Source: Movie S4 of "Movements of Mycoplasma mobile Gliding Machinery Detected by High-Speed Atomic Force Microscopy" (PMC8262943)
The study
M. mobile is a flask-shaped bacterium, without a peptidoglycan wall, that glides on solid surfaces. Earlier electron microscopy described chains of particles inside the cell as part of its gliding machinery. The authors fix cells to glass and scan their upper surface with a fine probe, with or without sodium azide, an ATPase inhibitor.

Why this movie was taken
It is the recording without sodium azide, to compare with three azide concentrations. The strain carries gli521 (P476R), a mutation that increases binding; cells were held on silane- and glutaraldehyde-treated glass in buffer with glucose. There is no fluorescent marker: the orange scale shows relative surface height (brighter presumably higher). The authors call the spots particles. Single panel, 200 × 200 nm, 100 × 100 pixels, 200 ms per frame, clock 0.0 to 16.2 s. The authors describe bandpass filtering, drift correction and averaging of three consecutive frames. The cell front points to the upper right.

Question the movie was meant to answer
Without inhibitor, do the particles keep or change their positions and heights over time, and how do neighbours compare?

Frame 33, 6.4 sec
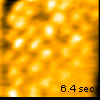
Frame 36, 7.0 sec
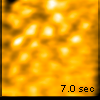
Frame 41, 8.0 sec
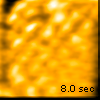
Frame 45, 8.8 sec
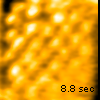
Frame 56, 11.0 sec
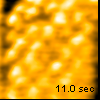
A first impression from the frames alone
One flank site hands its height to a second site about 15-18 nm outward, and the change lasts. Seen: from 0.0 to about 6.0 s the inner site usually carries the peak, while the outer position is at most a shoulder. At 6.4-6.8 s both show as two lobes, then both weaken. By 7.8-8.0 s the outer site is the tall one, and it stays tall to 16.2 s, when a small lobe reappears near the inner site. This is larger than the shifts of up to about 10 nm in the summary and looks like an exchange between two fixed sites rather than a slide. Inference: the two sites could be the two parts of one paired motor unit, two neighbouring units, or one unit tipping between stable poses.

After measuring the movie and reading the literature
Two neighbouring motor spots swap which stands tall
On the edge of one Mycoplasma mobile cell imaged by high-speed AFM, one spot faded once while a second spot about 17 nm away, already present, became the taller for the last 8 seconds; they look like two neighbouring particles during a wider rearrangement, but an imaging drift jump at the same moment leaves the cause open.

Mycoplasma mobile carries chains of ATPase particles under its membrane. This movie shows them as bumps, without azide. The first reader saw one flank bump give way to another further out.

Limits first. This is one exchange, in one pair, in one cell. Unfiltered heights are not available, so sliding and exchange could not be told apart on raw data, and the filtered one-peak versus two-peak fit was inconclusive. No other movie gives a clean match.

The change itself is in the pixels. The inner site falls from 236 to 160 on the colour index, the outer rises from 191 to 244, and the new order lasts from frame 40 to 82. They are 16.5 nm apart. The outer site is a distinct maximum in the first frames, and both maxima are present in most frames from 31 to 41. The inner bump partly returns in frames 79-82.

It is not a private event. Eleven of thirty sites make their best step in frames 33-42, and pattern correlation falls in the left and middle bands but not on the right. The same frames contain a drift-correction jump, both sites dim inside it, and rim sites brighten afterwards. During the jump the inner maximum lies about 3 px outward, only partly explained by registration, and two left windows match best when shifted outward. Motor action, cell slip, probe pressure and filtering at the edge cannot be separated. Drift alone is an unlikely account, because the right interior keeps its pattern and two close neighbours hardly change.

The two halves of a paired unit are disfavoured: those lie about 10-11 nm apart along the chain, and this vector runs across it. One unit tipping is possible, and the direction is leftward like the reported stroke, but the distance is about twice 8 nm and it persists. Two neighbouring particles fit best. In Fig 3C I read two tracks at this spot, and I reach the authors' n=22 only by counting both.

S5, at 15.4 mM azide, has a loosely similar flank pair, but inward, with r=-0.50 and a gap between fading and rising. Whole-pattern persistence is 0.65 and 0.68 at the two lower azide levels and 0.89 at the two higher ones, as the paper's slower movement predicts, but each is one cell, and exchange scores do not fall smoothly with dose.

Seen: a lasting change of order between two coexisting sites. Inferred: neighbouring particles. Untested: cause and coupling. It is a longer, larger and drift-confounded example of motion already reported.

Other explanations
1. Scan, drift or edge-filter artefact as the main cause, about 25%. FOR: drift jump at the same frames, rim-wide brightening, bandpass beside a dark edge, outward best shifts in two left windows. AGAINST: the two nearest right-hand interior columns at rows 14-32 keep r 0.87-0.97 at shifts of 0-2 px; (20,43) and (31,11) change by only -3 and -5; the new order outlasts the jump.
2. One unit moving or tipping between two poses, about 12%. FOR: the direction is leftward of gliding (my geometry from the front arrow), as in the paper's stroke; intermediate positions in frames 35-38. AGAINST: 16.5 nm is about twice 8.0±1.9 nm; it lasts over 8 s; both sites are occupied together beforehand; Fig 3C appears to hold two tracks.
3. The two parts of one paired unit, about 3%. AGAINST: 10.0 nm between peaks in a particle and 10.4-11.2 nm in isolated dimers, aligned along the chain, while this vector is across it.

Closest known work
PMC8262943 (source, opened) is nearest: same movie, same spots apparently traced, individual leftward and inward moves that return. Left as new: only that one neighbouring pair changes order once and stays so for 8 s, over about twice the distance, in one cell.
PMC8406192 (opened by passages): ring distance 10.4-11.2 nm, 31 nm chain interval; disfavours the paired-unit reading.
PMC6935860 (opened by passages): electron cryotomography of the chains; no adjacent-chain spacing found in the passages seen.
PMC11852755 (opened by passages): review restating the source result.
PMC11864180 (not opened, search listing only): cryo-EM of the dimeric F1-like ATPase.

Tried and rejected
Whole-image tip change or double tip: disfavoured, right interior unchanged. Same outward jump of every flank neighbour: not seen at (20,43) and (31,11), though two left windows do match best when shifted outward. Paired-unit separation: disfavoured by size and direction. One-peak versus two-peak fit: inconclusive, the one-peak fit is better in many frames and its centre passes through intermediate values in frames 35-38; neighbouring peaks contaminate the profile. Reciprocal coupling inside plateaus: not found, r=+0.07 and +0.25. Uniqueness: not unique; the pixel-level score of 115 exceeds this movie's 99.9th percentile (103), but S5 reaches 134, and S6 and S7 still reach 83 and 91. Fractions above 80 are 0.0036, 0.0043, 0.0002 and 0.0016 for 0, 15.4, 76.5 and 765 mM, so no smooth dose order. A check stopped with an error at S7 because no pairs existed.

